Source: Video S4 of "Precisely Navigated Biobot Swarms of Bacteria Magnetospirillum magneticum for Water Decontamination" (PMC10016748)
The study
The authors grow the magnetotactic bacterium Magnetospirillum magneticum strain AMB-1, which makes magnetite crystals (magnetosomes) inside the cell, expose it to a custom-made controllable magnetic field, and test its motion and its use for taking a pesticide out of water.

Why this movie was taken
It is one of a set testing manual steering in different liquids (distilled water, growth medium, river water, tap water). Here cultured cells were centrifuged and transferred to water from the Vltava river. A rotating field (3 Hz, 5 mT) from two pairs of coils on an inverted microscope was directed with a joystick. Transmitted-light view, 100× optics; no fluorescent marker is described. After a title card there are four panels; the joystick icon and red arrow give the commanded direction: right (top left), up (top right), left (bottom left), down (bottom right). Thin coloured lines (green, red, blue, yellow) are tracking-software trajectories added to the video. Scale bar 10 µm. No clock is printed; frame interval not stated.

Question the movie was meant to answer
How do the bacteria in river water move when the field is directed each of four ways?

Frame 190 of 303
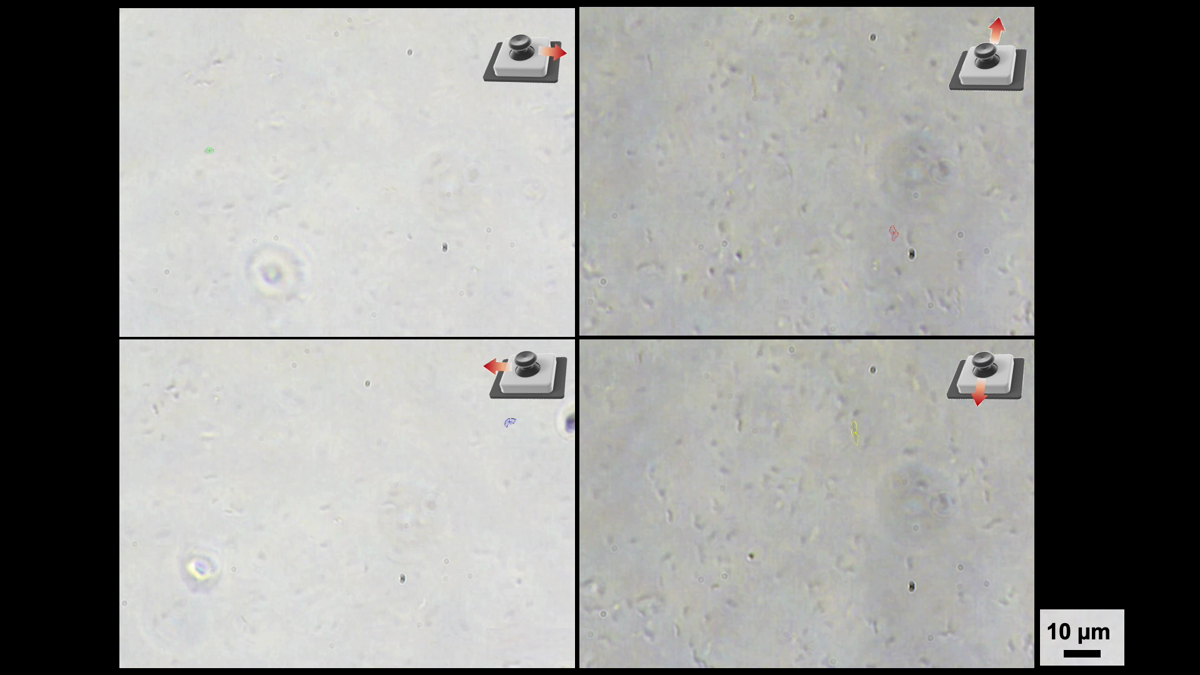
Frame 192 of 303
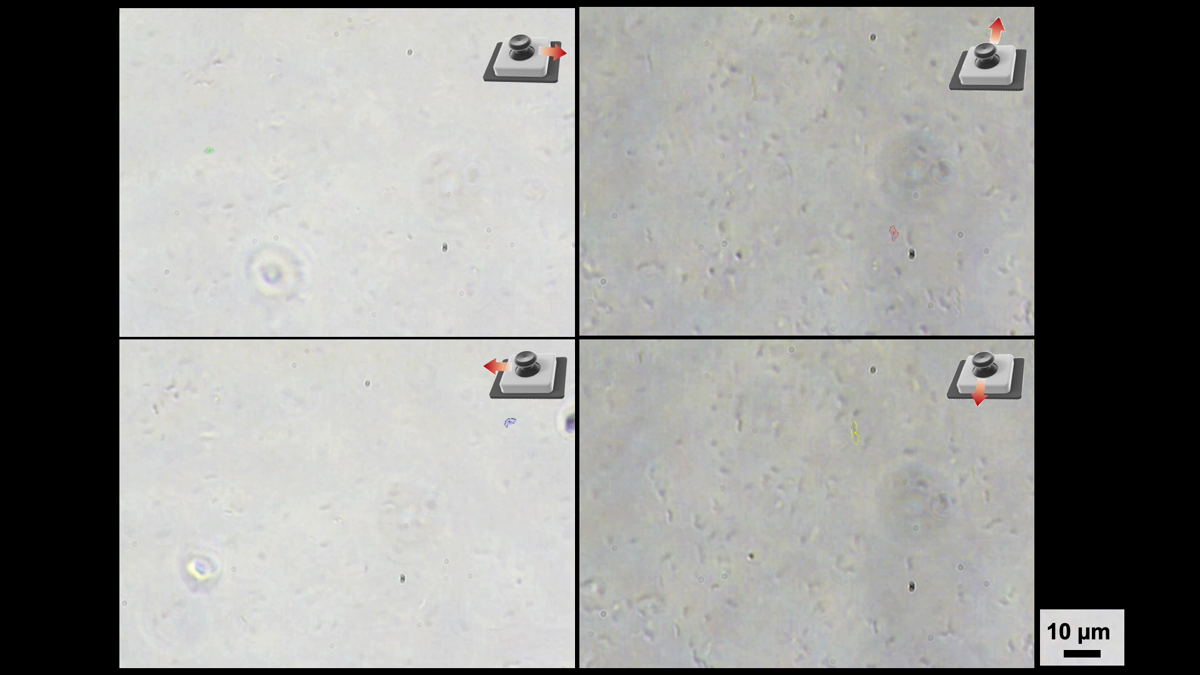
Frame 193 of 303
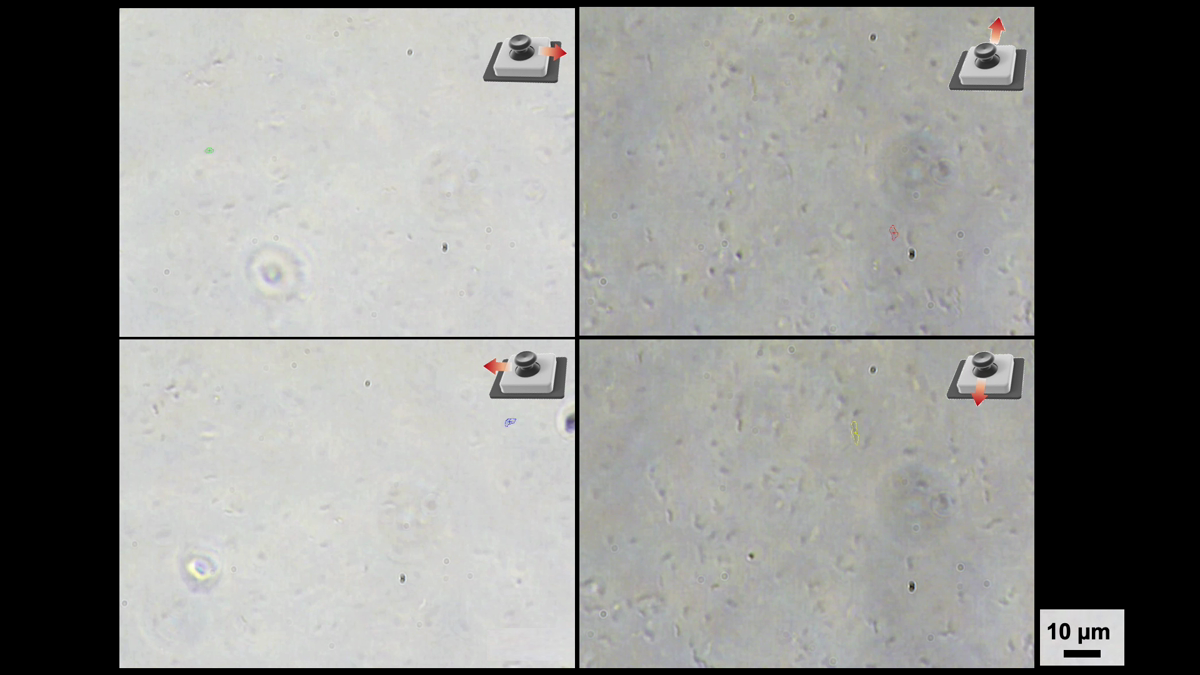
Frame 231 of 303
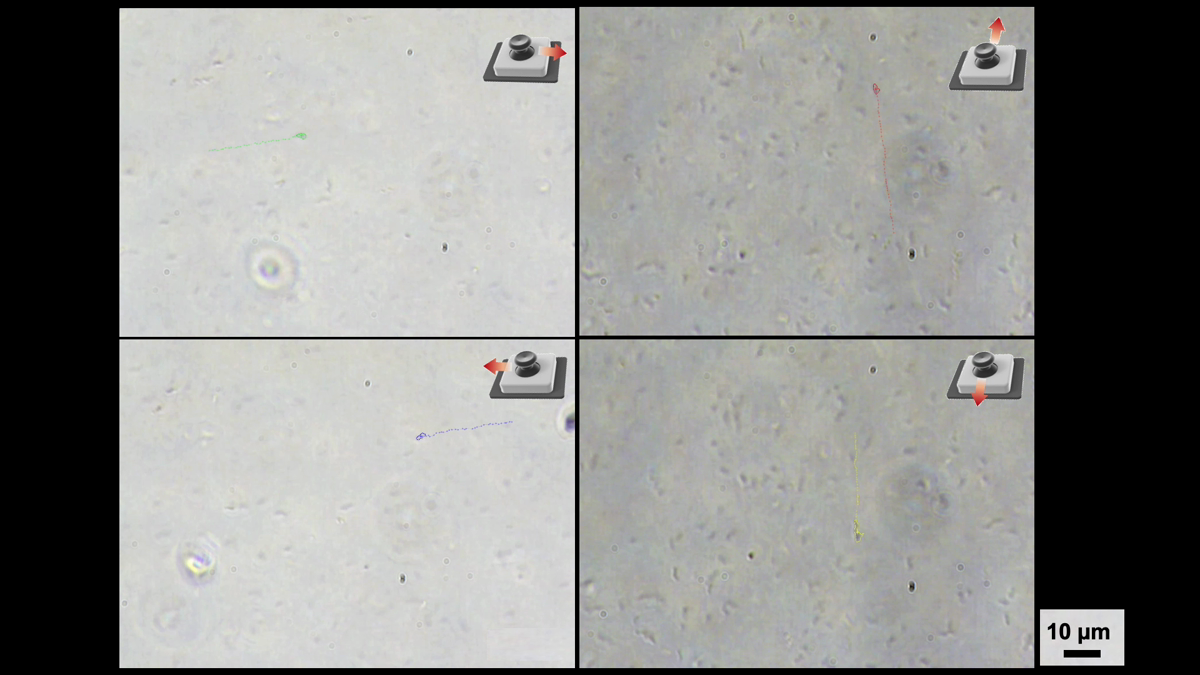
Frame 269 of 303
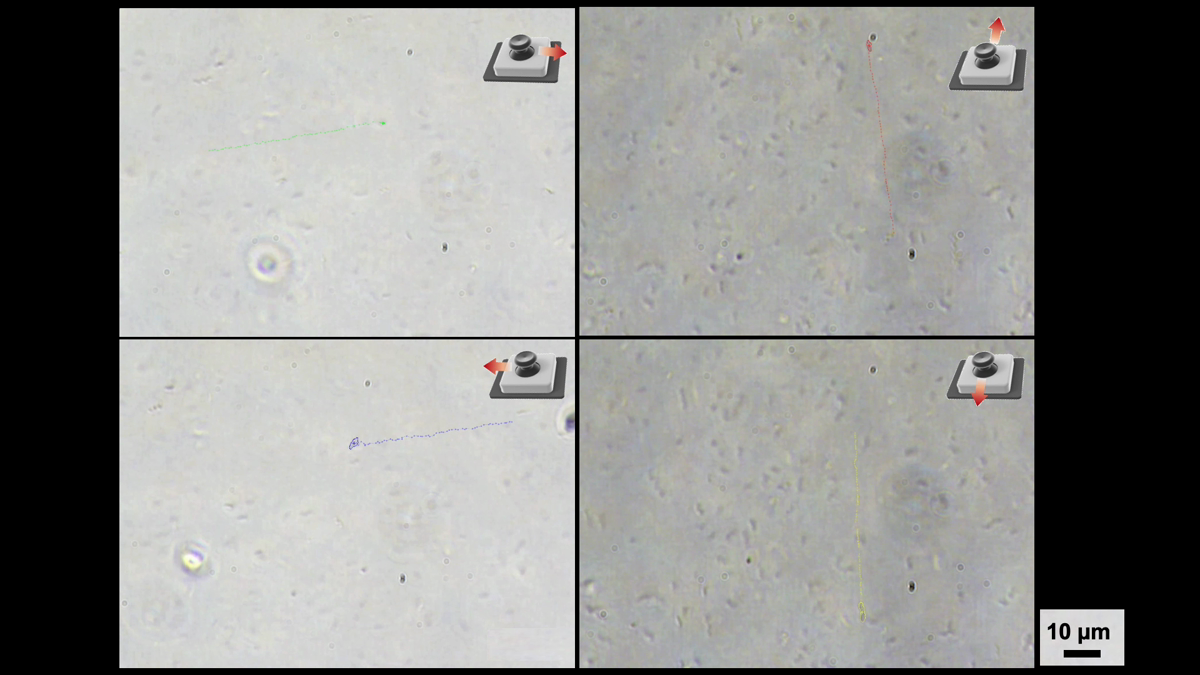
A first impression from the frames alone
Cells travel lengthwise without visible turning in a field described as rotating at 3 Hz. The moving bodies keep their long axes along their paths, and no end-over-end cycle shows. From geometry, rolling along the glass in both left-right and up-down directions needs a field that rotates out of the image plane about two different in-plane axes, so it needs three field axes. The background mentions only two coil pairs. If both pairs lie in the image plane, a rotating field should spin cells visibly, and none is seen spinning. The effective field may therefore be a fixed or rocking direction that steers flagellar swimmers, so the 'rotating field' may not be what drives travel. Cells too weakly magnetised to follow the rotation would rock without a favoured axis, which also does not fit. Coil orientation and true frame rate are unknown, so this is an inference.

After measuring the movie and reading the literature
Steered magnetic bacteria swim lengthwise without 3 Hz turning
In these clips, magnetic bacteria said to be driven by a field rotating three times a second mostly point along the commanded line and swim lengthwise without turning at that rate, as they are known to do in a steady field that acts as a compass.

What could not be tested comes first: nobody recorded the field at the sample, the movies carry no clock, and there is no mutant without flagella or magnetite. All rates below assume 30 frames per second, which gives 16 um/s, in line with the paper's 19 +/- 8.

Magnetotactic bacteria carry a magnetite chain that acts as a compass needle, while flagella supply the push. The first reader noticed that cells in river water travel lengthwise with no spinning, though the field is described as rotating at 3 Hz. The pixels agree. Tracking bodies without the authors' overlays, 91 of 96 movers have their long axis within 20 degrees of their path. Right and left share one axis, up and down another. 78 of 97 go the commanded way; 19 do not, 9 of them going opposite. Slow bodies do not drift.

None of 85 tracks turned faster than 0.51 Hz net. Rocking, path wiggle and apparent body length show no excess at 3 Hz in the median cell, and injected test signals of 5 degrees or 10% length were recovered. Smaller ripple, or a few odd cells, could be missed.

In distilled water, medium and tap water, 11 of 12 panels repeat this: 149 of 162 bodies aligned, 125 of 164 going as commanded. The failing panel, tap water 'up', is frozen for most of the interval and is not a fair test. Free-swimming cells also travel lengthwise but share an axis only weakly. So lengthwise travel is just swimming; the shared axis that follows the joystick is the magnetic part. In the clockwise movie, four of four tracked cells loop at 0.26-0.31 Hz, with one panel's population axis giving the opposite sign.

Both the apparatus photograph and Scheme 1 show two coil pairs with horizontal axes, so the field should lie in the image plane and rolling is unlikely. Published AMB-1 values put the following limit near 8 Hz at 5 mT, although the lowest reported moments would put it at 1-2 Hz. Cells left behind by the rotation would have no axis that follows the joystick.

The best explanation, inferred, is a field held steady during each clip, aligning cells that swim by their own flagella. The source paper half says this while calling the drive a 3 Hz rotating field. The follow-up PMC12333422 says it plainly, and PMC3861366 measured AMB-1 alignment in constant fields. The first reader was right on the main point, but the biology is ordinary. What remains is a mismatch in a method description.

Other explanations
1. In-plane 3 Hz rotation followed by cells (<1%). Predicts spinning or 0.85 um loops; 0 of 85 tracks turn above 0.51 Hz and path wiggle is 0.07 um. Against this exclusion: it needs playback near 30 fps.
2. 3 Hz rotation too fast to follow (about 2%). With moment 4.3e-16 A m2 and drag 4.26e-20 step-out is near 8 Hz at 5 mT (my calculation); with the lowest published moments (0.5-1e-16) it is 1-2 Hz. But such cells would have no axis following the joystick.
3. Rolling in a vertical rotating field (about 1%). Needs a vertical coil, not visible; apparent length shows no 3 or 6 Hz cycle.
4. Field reversing sign at 3 Hz along a line (about 3%). Would remove direction sorting (78/97) and give to-and-fro paths, not seen along or across the path.
5. Steady field plus a small 3 Hz ripple (about 5%). Rocking under about 5 deg cannot be excluded.
6. Flow or stage drift (<1%). Slow bodies do not move (n=26).
7. Motion blur stretching outlines along travel (<1%). May add a little; not tested separately. Rods are visible by eye.

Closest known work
PMC12333422 (opened) is nearest: a follow-up that cites this as its own previous work. It states that AMB-1 aligned in a 'directional magnetic field' and swam in the set direction, that the joystick moves them 'along the directional magnetic field', and that rotating X-Y fields give flagella-driven circles. Same conclusion. Differs: no body-angle test, and in the passages read no comment on the earlier 3 Hz wording.
PMC3861366 (opened): AMB-1 in constant fields up to 6 mT travel along the field line, both ways; source of moment and drag. Differs: no joystick, no strong polar bias.
PMC6817740 (opened): M. gryphiswaldense steered by a turning in-plane field; stopped cells spin with the field.
PMC10924878 (opened): magnetotactic bacteria in rotating fields; step-out conditions 14 Hz at 12 mT and 24 Hz at 20 mT. Different aim.
Left as new: only the mismatch between the stated 3 Hz drive and the motion shown.

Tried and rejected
Overlay outlines for body angle: they jitter, so untracked bodies were used. Scale-bar readings of 17 and 21 px came from a cut crop; corrected to 37 px. Blob-based population phasor in S6 gave inconsistent rates between panels; the gradient axis gave 0.26, 0.34 and 0.26 Hz in three panels but the opposite sign in DW (-0.26), unexplained; overlay-head tracking gave 0.26-0.31 Hz in all four, with 26-28 deg residuals in tap and river water. S6 loop speeds of 29-31 um/s in tap and river water, and 19 in DW, exceed Figure S5A (medium, 13, is below it), so S6 playback may be retimed. Tap-water 'up' was found to be frozen for most of the interval, so its bad score is not a fair test.

